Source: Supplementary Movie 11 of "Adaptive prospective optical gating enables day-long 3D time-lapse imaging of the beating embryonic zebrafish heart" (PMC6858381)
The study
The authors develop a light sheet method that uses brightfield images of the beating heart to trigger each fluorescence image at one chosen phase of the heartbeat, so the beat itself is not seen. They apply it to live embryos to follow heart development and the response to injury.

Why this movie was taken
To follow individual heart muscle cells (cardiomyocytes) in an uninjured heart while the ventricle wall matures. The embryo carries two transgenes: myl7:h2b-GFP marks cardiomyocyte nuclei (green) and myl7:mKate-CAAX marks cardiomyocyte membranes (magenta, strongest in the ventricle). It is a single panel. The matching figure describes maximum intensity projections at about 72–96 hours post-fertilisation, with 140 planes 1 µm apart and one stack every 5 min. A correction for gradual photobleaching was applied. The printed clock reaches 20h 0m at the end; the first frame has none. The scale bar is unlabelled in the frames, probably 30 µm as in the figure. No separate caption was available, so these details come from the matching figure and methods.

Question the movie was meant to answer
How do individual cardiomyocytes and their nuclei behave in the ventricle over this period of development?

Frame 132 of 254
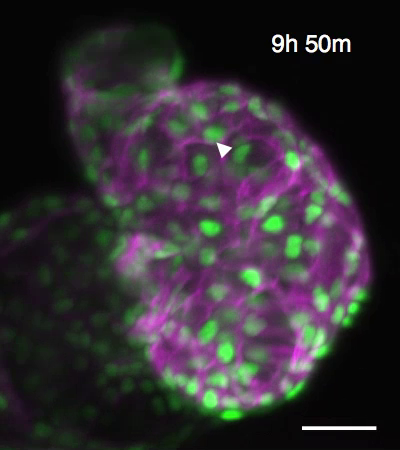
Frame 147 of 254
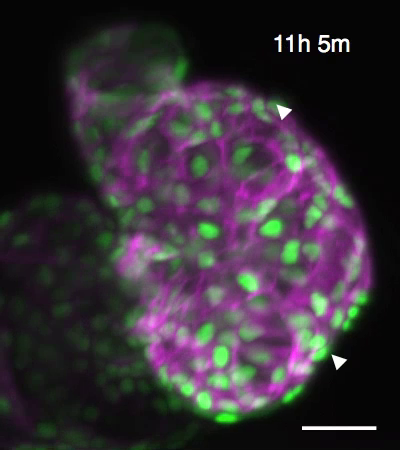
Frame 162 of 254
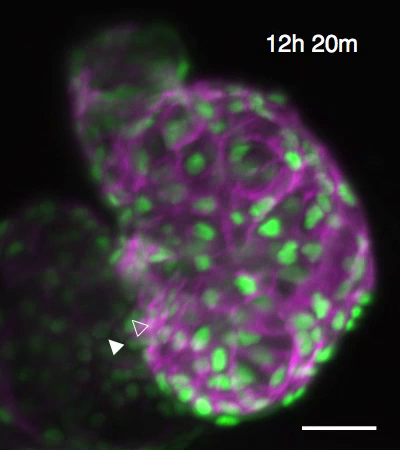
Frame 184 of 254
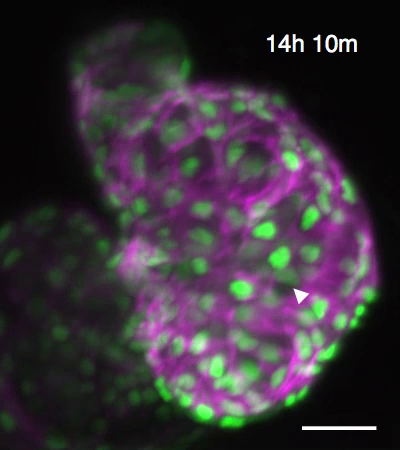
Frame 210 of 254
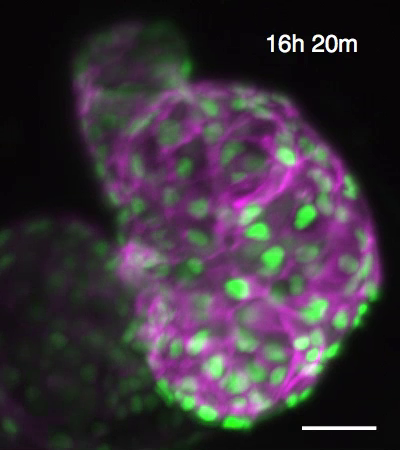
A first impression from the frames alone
Three edge divisions separate their chromatin across the wall. Seen: at about 11h 30m, 15h 50m and 16h 10m one sister moves inward and the other toward the edge, whereas the first division at about 9h 20m separated along the wall. Known: thin sheets usually divide in the plane of the sheet. Inference: across-wall division would put a daughter directly into a deeper layer and could add to trabeculation alongside delamination. The sample is small and the angles are two-dimensional.

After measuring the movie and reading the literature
Some heart-muscle divisions point across the wall
In a flattened view of one live zebrafish heart, 3 of 4 readable dividing muscle cells near the edge separated roughly inward-outward, but the source paper already reports such divisions and this view cannot show that a sister entered a deeper layer.

The ventricle wall at three days is a thin sheet of muscle cells, and whether a dividing cell can place a daughter in a deeper, trabecular layer is debated. The test this needs, the division angle in three dimensions, cannot be run here: the movie is a maximum projection.

In two dimensions the first reader is right. Of five marked divisions near the edge of this one heart, four can be scored. The first separates at 15-27 degrees to the outline; the other three at medians of 71-84 degrees, with wide ranges, just after anaphase. The first of those three falls to 49 degrees within half an hour. Neighbours stay still, and there are no repeated frames or registration jumps. In two of the three the outer sister touches or overlaps a nucleus that was already there.

The step to layers is not supported. A division within a curving wall also looks like an inward step. For the last division this needs sisters 6-10 um apart, much like the 4-8 um seen in other divisions; for the other two it needs 6-10 um under some assumed curvatures and 10-22 um under others. Random in-plane directions would rarely give three of four such angles (0.003-0.04), but randomly oriented axes would do so with probability 0.06, and the cases were picked after looking. My earlier depths for the last division were distorted by the arrowhead and have been replaced.

The sisters also do not sort simply. The inner sister at 11h30m stays at about 8-12 um. The outer sister at 16h waits at the edge for some 50 minutes and then moves inward to 8 um. Both sisters of the last division start well inside the outline, at 13.5 and 8.1 um, and the inner one travels to 23 um, which may be movement over a face of the heart or into the lumen.

The paper already makes the central point. Citing this movie, it reports divisions parallel and perpendicular to the wall axis and proposes that division is coupled to luminal migration. Fig. 6b pictures pairs matching the first and last of these divisions, and Supplementary Fig. 5c resolves one of each orientation, warning that only oblique 3D slices identify it. In mouse, 44% of 109 mitoses were perpendicular.

The observation is real in projection for 3 of 4 scorable divisions; its layer reading is undecided, and the idea is the authors' own.

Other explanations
1. In-plane division on a curved wall, seen in projection (about 45% for all three). For: for division 4 the 3D separation needed at f209 is 5.9-10.0 um, overlapping the 4-8 um measured between sisters of other divisions here. For divisions 2 and 3 it is about 6-10 um if the outline offset d0 is 0.5-1.5 um and R is 15-30 um, which also overlaps. Against: with larger offset or radius, divisions 2 and 3 need 10-22 um within 10 min of anaphase; the in-plane direction must also be near radial in three of four. Wall radius and offset are assumed, not measured.

2. Wrong outer sister in division 2 or 3 (about 10%). For: overlap with a pre-existing nucleus. Against: a second lobe on the division-2 edge body and a new lobe in division 3 appear after mitosis.

3. Heart drift or gating jitter (under 3%). Against: neighbours stay fixed while sisters move; no duplicate frames or jumps.

4. Preferred across-wall orientation that feeds trabeculae (under 5% established here): 1 heart, 4 scorable divisions, no 3D or fate data, and isotropic axes are not rejected.

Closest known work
Nearest, opened: PMC6858381 (source): same heart, the same marked divisions, both orientations, and the proposed link to trabeculation, with a 3D reslice. Left as new: only 2D angles for four divisions and one outer-sister reversal.

PMC11416060 (opened): mouse left ventricle at about E8.75, 109 mitoses, 44% perpendicular (over 60 deg) and 25% parallel (under 30 deg). Differs: mouse, fixed tissue.

PMC4826812 (Li et al. 2016 mouse oriented-division lineage tracing, cited by PMC11416060): tried, not in the open collection.

PMC7000217 (opened) and PMC5477525 (opened): zebrafish trabeculation; no division-angle data in the passages found. PMC9116504 (opened): review, delamination.

PMC12460811, PMC11408654, PMC8916774: titles and openings only.

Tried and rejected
- Automatic centroid refinement: slid onto neighbours; replaced by hand-placed points with jitter.
- Outlines with the arrowhead masked out: cut into the heart at f209 and gave false depths; replaced by arrowhead-free outlines.
- Reading division 4 as a 3-fold jump of the inner sister from 10 um: withdrawn; it starts at 13.5 um.
- First curvature calculation seeming to exclude in-plane division: withdrawn after varying offset and radius.
- Top-edge division: sisters not assignable.
- Repeat in Movie 10: membranes only.
- Edge drift: neighbour depth is constant.

